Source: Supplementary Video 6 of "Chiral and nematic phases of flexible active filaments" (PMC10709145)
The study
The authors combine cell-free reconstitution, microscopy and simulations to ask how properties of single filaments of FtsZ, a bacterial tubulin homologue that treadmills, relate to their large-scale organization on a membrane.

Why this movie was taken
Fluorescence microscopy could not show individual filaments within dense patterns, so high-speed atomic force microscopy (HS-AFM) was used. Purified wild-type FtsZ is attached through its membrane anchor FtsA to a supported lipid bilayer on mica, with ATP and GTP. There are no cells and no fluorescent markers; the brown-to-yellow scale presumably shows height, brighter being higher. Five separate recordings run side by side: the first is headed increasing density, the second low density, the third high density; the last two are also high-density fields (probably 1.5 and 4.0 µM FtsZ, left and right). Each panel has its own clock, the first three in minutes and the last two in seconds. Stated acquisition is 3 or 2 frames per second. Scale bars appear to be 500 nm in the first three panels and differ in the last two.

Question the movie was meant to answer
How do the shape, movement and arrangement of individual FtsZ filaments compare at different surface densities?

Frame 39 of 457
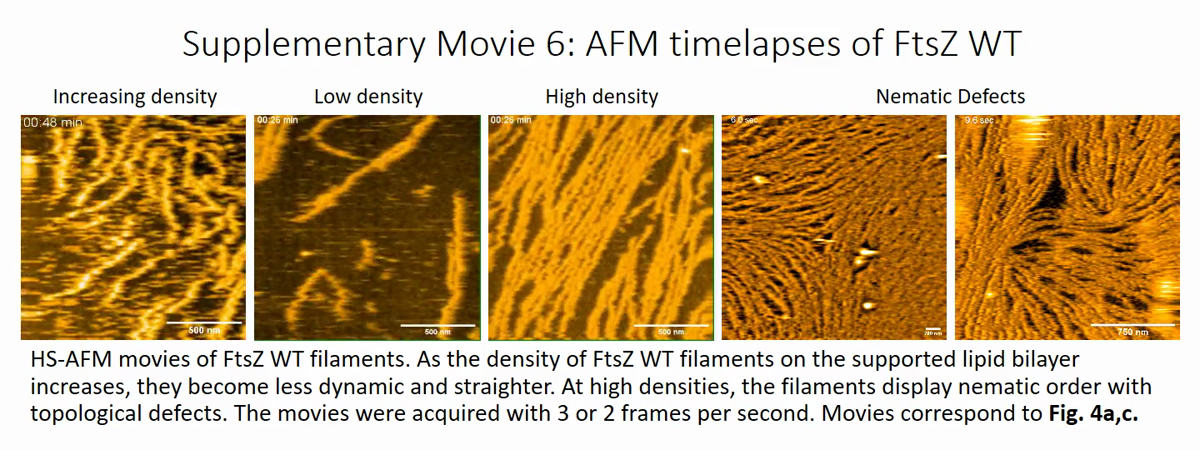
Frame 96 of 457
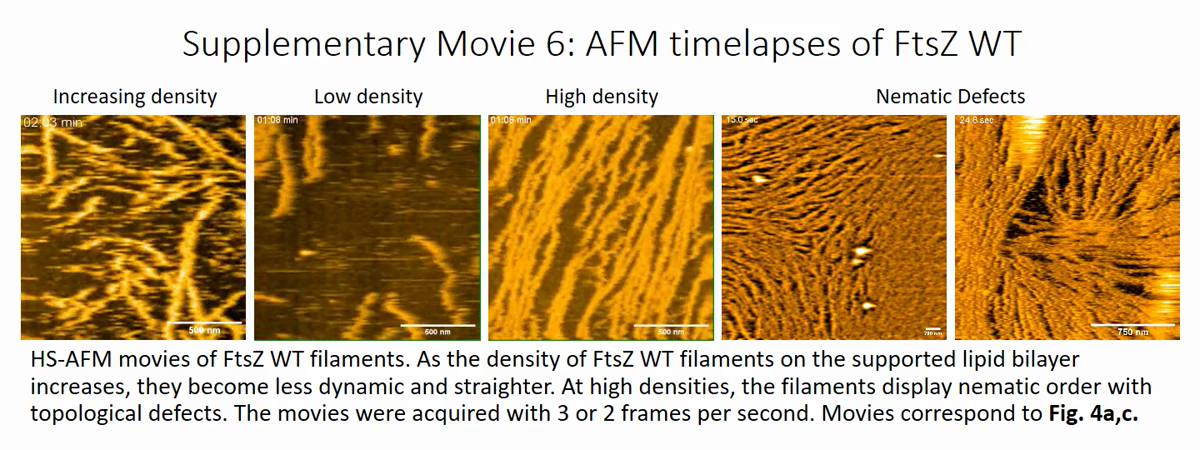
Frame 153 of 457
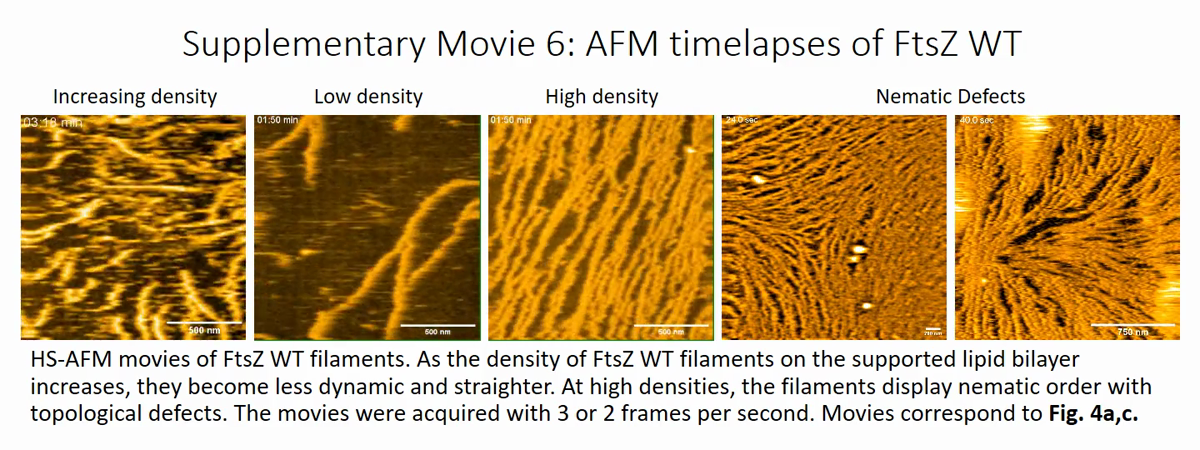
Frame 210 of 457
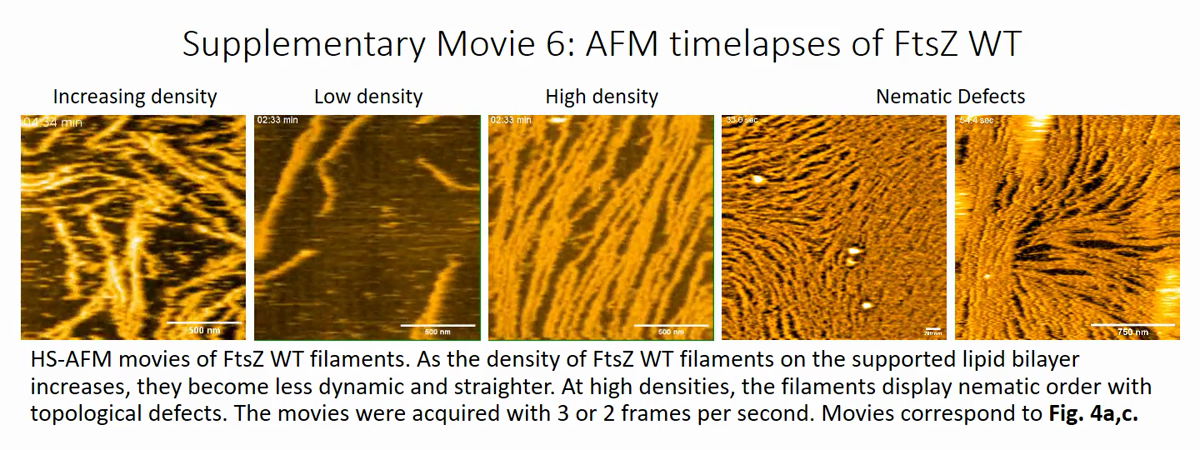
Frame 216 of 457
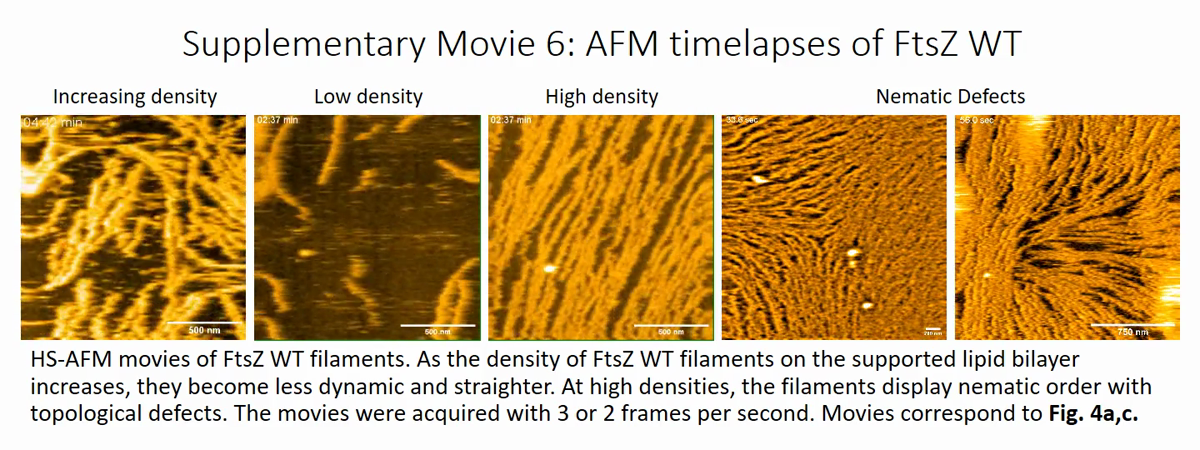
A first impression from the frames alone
Opposite half-integer defects stall near each other, then annihilate within a few seconds. Seen: the three-sided hole (−1/2) and the adjacent small fan (+1/2) draw closer by about 22–24 s and stay a few hundred nanometres apart to about 28 s. Filaments then bridge the hole, and by about 34 s only slits and one fan core remain. Known: in a passive nematic, elastic attraction should bring such a pair together with smooth acceleration. Inference: a stall followed by sudden merging suggests a local barrier, such as an empty core that filaments must first bridge, so filament growth or turnover may set the time of annihilation rather than elasticity alone. This is one event, and the two cores are located only approximately.

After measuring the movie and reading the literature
FtsZ defect pair lingers, then annihilates
In one recording of a dense carpet of bacterial FtsZ filaments, two opposite flaws in the alignment pattern stayed about 0.4 micrometres apart for nearly 30 seconds, drew together over about 2 to 4 seconds, and then vanished for good; what held them apart is not known.

FtsZ filaments packed on a membrane align like a nematic, and faults in alignment appear as half-integer defects. The first reader proposed that one opposite pair stalled and then suddenly annihilated, with filament bridging or turnover setting the time. The cause could not be tested: turnover was not altered, and there is only one annihilation in the experimental movies opened.

The annihilation is real. After removing repeats there are 145 scans, 0.8 s apart. In 37 of 37 scans to 28.8 s the central window holds two +1/2 and one -1/2; afterwards one +1/2 remains, and net charge is +1/2 in 144 of 145 scans.

The stall is real but longer than described. Separation averaged 452, 470 and 397 nm in successive thirds of the first 29 s, without a significant trend. On synthetic textures with an empty core the tracker returned 300-500 nm separations to within about 50 nm, so it does not create this plateau. The closing at 22-24 s is not distinctive; at 18-28 s the -1/2 instead neared the other, larger fan.

The collapse is rapid but its sharpness is overstated. Raw values fall from 487 to 173 nm in 1.6 s; averaging three scans gives about 4 s, and readings below 250 nm are biased low.

Smooth, noise-free elastic attraction describes this poorly. A plateau and drop fits better, and a three-charge model with the right lifetime should be near 100 nm at 28 s, where about 400 was seen. That does not establish a turnover barrier. Drops nearly as large occur within the plateau. Noise-driven capture reproduces a late plateau often when diffusion is high, rarely at the lower diffusion suggested by the bounded fluctuations.

Bridging is mixed evidence. Strands cross the hole around the collapse, but dark area hardly changed until afterwards, 0.21, 0.20, then 0.15. Filling was not a precondition. In simulated flexure-40 pairs, three candidate endings mostly declined steadily; some flexure-200 pairs held their spacing.

The paper states that defects move little yet merge and annihilate, citing this movie. Figures 3, 4, 5 and Extended Data 5 and 6 show no separation curve. PMC11473364 already reports that treadmilling heals FtsZ nematic defects and that L169R does not; stalled pairs are known in endothelium.

Verdict: one genuine, charge-conserving annihilation with a long stall, mechanism undecided. What is new is a separation record for one pair.

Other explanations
1. Noise-driven capture without a barrier (about 35%). For: single-scan drops of -179 and -142 nm occur within the plateau, against -185 and -129 at the end. A noisy passive three-charge model keeps a late plateau in 37-44% of annihilations in the right time window at D=1000 nm2/s and 69-74% at D=2000. Against: separation rms saturates at 110-131 nm for lags of 2-12 scans, which suggests smaller D; then 13-17% at D=500 and 0-5% at D=100-300. Far-field defects and correlated localisation error are left out.
2. Localisation artefact. For the plateau: under 10%, by the synthetic control. For the sharpness of the last step: likely in part, since readings under 250 nm are biased low. For the annihilation itself: under 5%; an unresolved pair under 150 nm cannot be excluded at 35 s but none re-emerged in the following 80 s.
3. Smooth passive elastic attraction without noise (about 5-10%): checks.
4. Core left the field or was misidentified: not supported by the charge count.

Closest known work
PMC10709145 (opened, source): same event; annihilation and limited mobility stated, no separation curve found.
PMC11473364 (opened, nearest to the interpretation): treadmilling FtsZ dissolves misaligned filaments, 'treadmilling serves as an effective mechanism for defect healing', and L169R leaves nematic defects unresolved in HS-AFM. Same: turnover removes defects, FtsZ. Different: passages read give population order, not one pair's separation in time.
PMC12518141 (opened): in endothelial layers opposite defects stay bound and annihilate later once pairs reorient. Same stall-then-annihilate logic, different system.
PMC9894751 (opened): half-integer defects in passive actin nematics, no pair kinetics in passages read.
PMC8791053 (not opened): +1/2 self-propulsion with friction.
Left as new: only a scan-by-scan separation record for one FtsZ pair.

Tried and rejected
Duplicates removed. Smoothing 6-12 px: plateau stable; at 12 px the close pair mostly merges after 30.4 s and at 6 px it is mostly not tracked. Block bootstrap. Synthetic textures with and without a hole, and 3-scan averaging: plateau kept, abruptness weakened. Hole-edge-to-fan distance was dominated by small slits and dropped. Dot-based drift uncertain; separation does not need it. Square-root v plateau fits; passive three-charge models without noise and with noise. Video 5 pair linking only suggestive. Left defect panel viewed only by eye.

